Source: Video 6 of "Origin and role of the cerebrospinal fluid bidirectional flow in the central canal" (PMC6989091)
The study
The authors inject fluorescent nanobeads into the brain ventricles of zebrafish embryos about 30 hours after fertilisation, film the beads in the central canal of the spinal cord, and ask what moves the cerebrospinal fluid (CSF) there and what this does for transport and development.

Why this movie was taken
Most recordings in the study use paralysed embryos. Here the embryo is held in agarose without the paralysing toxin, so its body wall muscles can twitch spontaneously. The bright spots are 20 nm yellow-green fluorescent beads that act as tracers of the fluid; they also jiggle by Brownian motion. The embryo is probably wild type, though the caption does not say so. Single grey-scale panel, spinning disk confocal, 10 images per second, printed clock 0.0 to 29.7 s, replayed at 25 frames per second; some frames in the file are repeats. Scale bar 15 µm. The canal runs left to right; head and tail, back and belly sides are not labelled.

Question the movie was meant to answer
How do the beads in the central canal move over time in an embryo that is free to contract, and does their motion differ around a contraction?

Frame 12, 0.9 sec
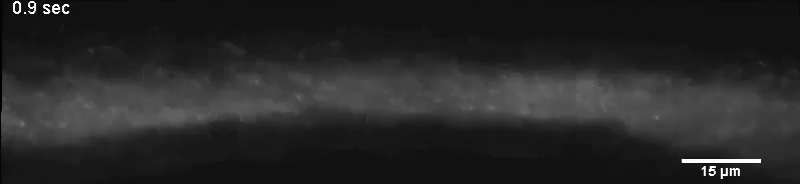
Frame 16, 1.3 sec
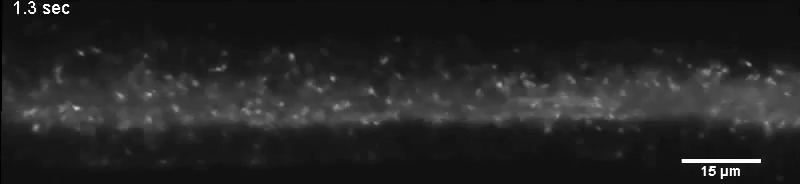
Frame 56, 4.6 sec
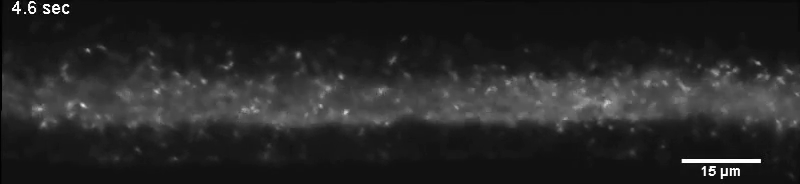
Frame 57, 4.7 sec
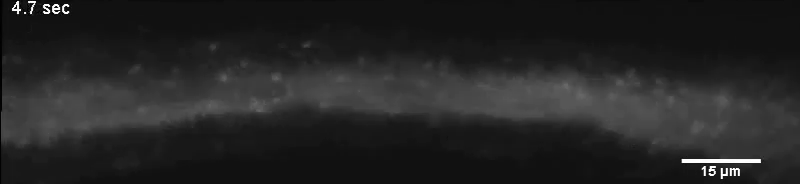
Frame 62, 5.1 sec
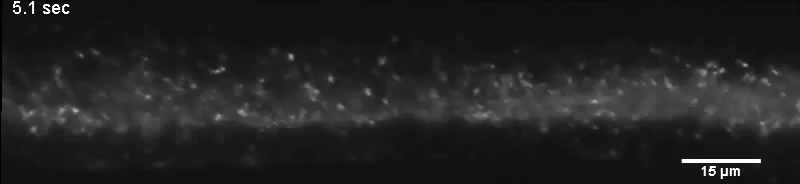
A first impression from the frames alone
Every readable surge runs the same way, leaving a volume imbalance: hidden return stroke or net pumping. Seen: after each twitch whose aftermath is readable, free beads stream leftward for seconds and are never seen streaming rightward. Rough integration of the noted mid-lumen speeds gives a few hundred µm of leftward travel over the recording, longer than the roughly 150 µm field, yet the haze neither empties nor builds up. Established: in so narrow a tube flow stops almost at once without a drive. Inference: either each arch throws CSF rightward during the blurred 0.2-0.6 s, at roughly 100 µm/s or more, and the visible flow is its slow return, or the twitching trunk acts as a valveless pump with net transport. These alternatives mean very different things for long-range transport.

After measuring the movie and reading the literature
After each twitch spinal fluid drifts one way
In this fish embryo the fluid in the spinal canal streams the same way for seconds after each muscle twitch; the source paper already describes this as the slow return after a fast opposite push, which this movie is too slow to show, and in a second embryo the direction switches between twitches.

What could not be tested comes first. To choose between a hidden return stroke and net pumping one must measure fluid displacement during the twitch. I tried in both contracting movies and got no clean reading in 7 twitches of Video 6 or 4 of Video 7. One brief twitch, at 9.8 s, leans rightward beyond 400 decorrelated pairs, but three others do not, and wall bands used as controls give asymmetries nearly as large. I make no claim from it.

What is seen is solid for this embryo and plane. With 59 repeated frames removed and wall beads used for registration, free beads run leftward in 6 of 6 readable aftermaths and in 59 of 59 half-second bins. Right of centre they go from about 4 µm/s before the first twitch to 11-17 µm/s afterwards, then slow; in the longest quiet spell the decay time is about 5.6 s. Summed travel is 175 µm for the whole field and 238 µm right of centre, against a 152 µm field. The same method finds opposite dorsal and ventral streams in a paralysed embryo. Tissue drift is not the cause, since the wall creeps the other way.

Two details differ from the first reading. Leftward flow persists at every lumen row at 25-28 s, so it is not only post-twitch. The haze is not constant: it falls after each twitch and recovers, with apparent narrowing after the first two, perhaps from a focal shift.

The single direction does not carry over. In Video 7, at one site, the surge is leftward after the first twitch and rightward after the next three. Only the signs are trusted, because that movie's time base is uncertain.

The preferred explanation is the published one. Citing this movie, the authors describe a displacement too fast to characterise, in either direction, then a slower opposite counter-flow. Fig 5D shows the decaying net flow and Fig 5E both signs over 204 contractions. Fig 6 shows faster transport in contracting embryos, in both directions according to the text. This argues against steady one-way pumping but does not prove that strokes cancel within an embryo. Against the return-stroke reading stand the missing opposite travel and the one-way flow 14 s after a twitch. Where fluid is stored is untested.

No paper found by title and abstract search balances the two strokes. The 40 Hz recordings in Methods are the natural next test. I score the finding as already reported.

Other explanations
1. Net valveless pumping (about 10%). For: 6 of 6 aftermaths one way, 175-238 µm in 30 s, and no measured opposite stroke. Against: direction switches at one site in Video 7 (1 left, 3 right); no link to contraction direction or strength in the paper; canal described as closed with zero mean flow; transport in contracting embryos is faster in both directions (Fig 6D, E). A net component in one embryo is not excluded.

2. Canal narrowed by the twitch and refilling (about 9%). For: width 9 to about 7.8-8.0 µm after twitches 1 and 2, and haze loss after each twitch, both recovering. Against: wall-bead match suggests a focal shift; the paper finds no significant diameter change. Untested by any 3D data.

3. Baseline leftward flow of the imaged plane, enhanced by twitches without a return stroke (about 4%). For: leftward before twitch 1 and at 25-28 s. Against: roughly threefold to fourfold surge locked to twitches.

4. Tissue drift or registration error (about 2%). Against: tissue creeps rightward while beads go leftward.

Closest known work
Nearest: PMC6989091 (source; passages and Figs 1, 5, 6 opened): same movie, same surge, same return-stroke reading, both directions across embryos. Left as new: only the counts for this movie (6 of 6 one way, late flow still one-way), and the remark that the stroke-return balance is unmeasured.
PMC6143598 (passages opened): bidirectional flow in paralysed embryos and CSF-contacting neuron responses to contractions; no post-twitch flow direction in the passages read.
PMC10617989 (passages opened): contractions only as an obstacle to imaging the Reissner fibre.
PMC4915066 (passages opened): directional movement between ventricles by photoactivated tracer; no twitch-driven canal flow in the passages read.
PMC9276781, PMC9774609 (abstract openings only): alligator movement and CSF pressure.
PMC2944263 (abstract opening only): valveless pump theory.
Olstad et al., cited by the source, was not found by two searches.

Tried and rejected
Frame-to-frame correlation with static beads left in was pulled to zero; replaced.
Bead matching across Video 6 twitches: no power at 0.5 s (control failed), no clear peak at 0.3 s.
Asymmetry across four short Video 6 twitches: looked strong against the quiet null but only 1 of 4 beat decorrelated pairs and the wall bands gave similar sizes, so the rightward stroke is not claimed.
Bead matching across Video 7 twitches: controls with equal gaps peak within 3 µm in 97% (4 frames) and 86% (7 frames) of 37 cases, but across the twitches the two field halves disagree and peaks are low (0.05-0.19); left-right asymmetry was within the control range in the right half, where the controls were measured. Within-twitch shifts locked to zero through fixed overlays or failed registration.
Video 7 long-gap null uninformative. End-of-field width values jumped between 8 and 24 µm and were discarded. Video 7's clock advances about 0.04 s per frame against a 10 Hz caption, so only its signs are trusted.

